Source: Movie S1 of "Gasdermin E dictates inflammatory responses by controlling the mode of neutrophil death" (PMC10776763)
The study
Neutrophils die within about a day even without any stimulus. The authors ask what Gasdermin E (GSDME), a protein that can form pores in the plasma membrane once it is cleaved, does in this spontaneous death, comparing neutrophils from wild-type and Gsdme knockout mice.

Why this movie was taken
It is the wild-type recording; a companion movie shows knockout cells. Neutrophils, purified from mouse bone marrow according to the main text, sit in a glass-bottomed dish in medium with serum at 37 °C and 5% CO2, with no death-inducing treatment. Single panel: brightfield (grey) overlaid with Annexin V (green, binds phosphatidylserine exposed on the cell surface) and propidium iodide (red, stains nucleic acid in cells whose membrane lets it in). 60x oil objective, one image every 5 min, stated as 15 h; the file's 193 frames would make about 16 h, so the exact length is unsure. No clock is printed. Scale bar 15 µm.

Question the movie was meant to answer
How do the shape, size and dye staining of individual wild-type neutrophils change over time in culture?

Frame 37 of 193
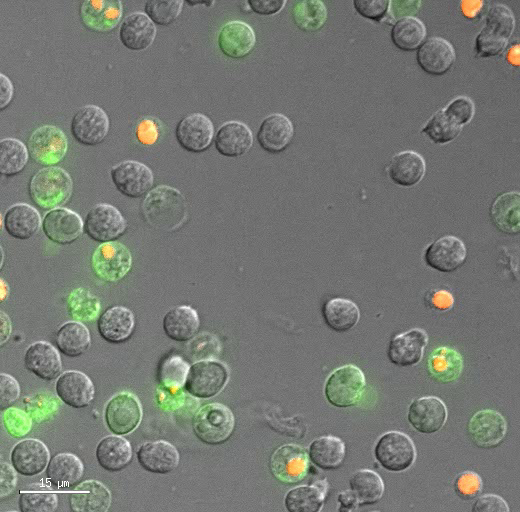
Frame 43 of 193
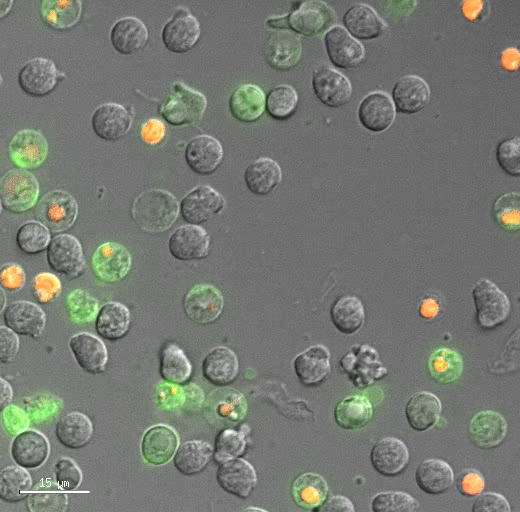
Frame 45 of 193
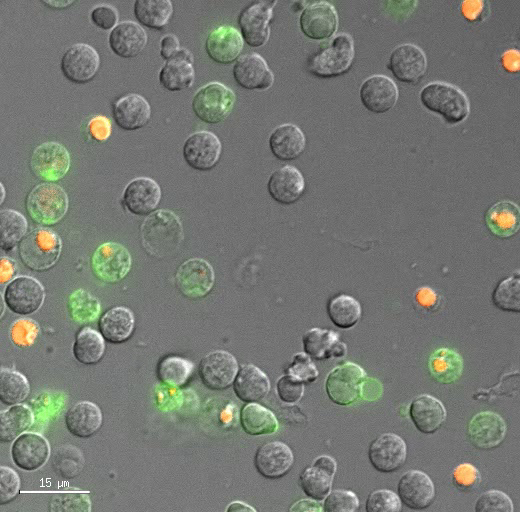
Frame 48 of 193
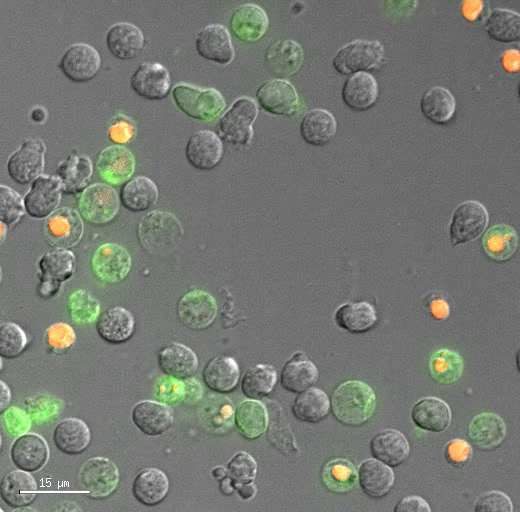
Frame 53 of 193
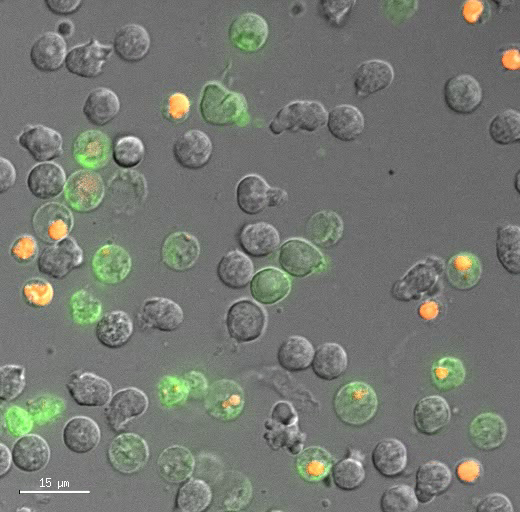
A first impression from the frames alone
A leaked neutrophil reverts to an Annexin V-positive, PI-negative look and keeps it for about 10 h. Frames: PI stains an off-centre nuclear mass by frame 32. The mass shrinks through frames 37-61 and is gone by about frame 66, roughly 2.5-3 h. The cell stays round, near 8 µm and Annexin V-positive to frame 193. Established: Annexin V-positive/PI-negative cells are usually scored as early apoptotic with an intact membrane. Inference: this cell is a post-lytic husk whose DNA was degraded or escaped, so a snapshot would place it too early in the sequence. Resealing is unlikely to explain the loss of an already stained nucleus, but bleaching could contribute. If DNA loss differs between genotypes, PI counts would mix membrane leakage with DNA persistence.

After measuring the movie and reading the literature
A few leaked neutrophils lose their death stain
One neutrophil whose membrane had burst took up the DNA dye propidium iodide, lost most of it within about two hours, and then kept the Annexin V-only look usually read as early apoptosis for over ten hours, something clearly repeated in only a few other corpses.

No independent DNA label, raw channel or nuclease test exists here, so DNA loss is an inference, and full loss of stain is a minority fate. With that said, the reader's cell is real.

Annexin V alone is usually read as early apoptosis; added propidium iodide (PI) means a leaky membrane. This neutrophil is smooth and Annexin V-positive until frame 27, turns granular at frames 28-29, and takes up PI from frame 31. Integrated PI peaks at 16,935 units, falls to 8,186 by frames 45-50 and to about 3,100 by frames 61-64. The reader missed the last step: in frame 65 the cell is knocked aside with its spot visible, and in frame 66 it is back, turned, without it. The remnant may have been dislodged or hidden. A cell swap is unlikely, since the nearest alternative is four times dimmer in Annexin V. The cell then stays round, Annexin V-positive and at PI baseline to frame 193.

Counting tempers the claim. Of 42 PI tracks in Movie S1, 24 are still PI-detectable in the last frame. Away from the edge, only 3 of 26 are below a quarter of peak at 2 h, but the median is 0.61, so slow fading is general, and less clipped objects fade more. Bleaching therefore probably contributes. It is not enough alone: in Movie S2 one lobe of a nucleus goes dark within about 15 minutes while the touching lobe stays bright, then follows, and the weakly Annexin V-positive body persists to the end. In Movie S1 a swollen cell fades in place, leaving a dark nuclear body.

The best reading of the target is a post-lytic husk that lost PI-binding DNA, about 70% likely. This is a known kind of event: permeable late-apoptotic cells go from 7AAD-high to 7AAD-low in active serum, some cells resisting (PMC4047901). That activity was abolished by heat and absent from heat-inactivated calf serum, the kind of serum used here. A cell-derived nuclease (DNase gamma acts in necrosis, PMC3846476) or plain escape is thus open. What is left as new is the live single-neutrophil sequence in that serum.

Figs 1, 2, S3, S4 and S5 and the text do not report it. The paper labels AV+PI- as apoptotic, so such husks could be misplaced, but whether they survive harvest is untested. I make no genotype claim: two Fig 1b examples resemble cells in the movie labelled knockout.

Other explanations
1. Photobleaching as main cause (about 10%, raised after). For: most corpses dim and clipping masks it. Against: touching lobes of ko7 under equal light, and low-clip objects that hold. A contribution is likely.
2. Rotation or focus change hides the last 10-20% (about 60% for that remnant only). For: it disappears in the one interval with displacement and turning. Against as a full explanation: >=80% was lost while the cell was in place.
3. Ejection of a fragment (about 15% for the bulk). For: tumbling and loose debris. Against: gradual decline over about 90 min; WT37 keeps a small dark nuclear body.
4. Replacement by another cell at f65-66 (about 8%). For: mobile cluster, 5 min gap. Against: Annexin V level, size, position.
5. Resealing (<5%). It would not remove bound PI; untested.
6. Overlay threshold and clipping. They shape the numbers and hide faint PI; they cannot make a mass fade from 16,935 to about 3,100.

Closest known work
Nearest: PMC4047901 (opened), Liang et al. 2014. Same: membrane-permeable dead cells lose DNA-dye signal over 45 min to 5 h while some stay bright. Differs: mainly Jurkat and carcinoma lines, flow cytometry, active human serum, serum-borne DNase I-like activity blocked by heat or G-actin, endpoint 7AAD-low rather than negative. Left as new: single mouse neutrophils followed live from PI entry to PI-negative with Annexin V kept for hours, in heat-inactivated serum, without phagocytes.
PMC3846476 (opened at keyword passages): DNase gamma cuts DNA in necrotic cells and may come from the dying cell. Same: a non-serum route. Differs: DNA laddering and TUNEL, no tracked PI loss.
PMC10776763 (source, opened): same recordings, loss not reported.
Gaipl 2004 is known only as cited in PMC4047901. Eight open-access searches found no closer paper; subscription papers were not searched.

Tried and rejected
Smooth fade to zero by f66: rejected. My earlier statement that neighbours keep 75-99% of PI was selective: withdrawn after counting every track. The a check decay table followed a fixed last position after a PI object was lost, so drifting corpses looked like losers; replaced by object-only measurement. Replacement by another cell: checked. Automatic diameter fit: unreliable. Green-only tracking mis-centred at f28 and f63-65: f62-68 remeasured at set positions. Genotype comparison: not drawn, because clipping differs between movies and the genotype of the Fig 1b cells is unclear.

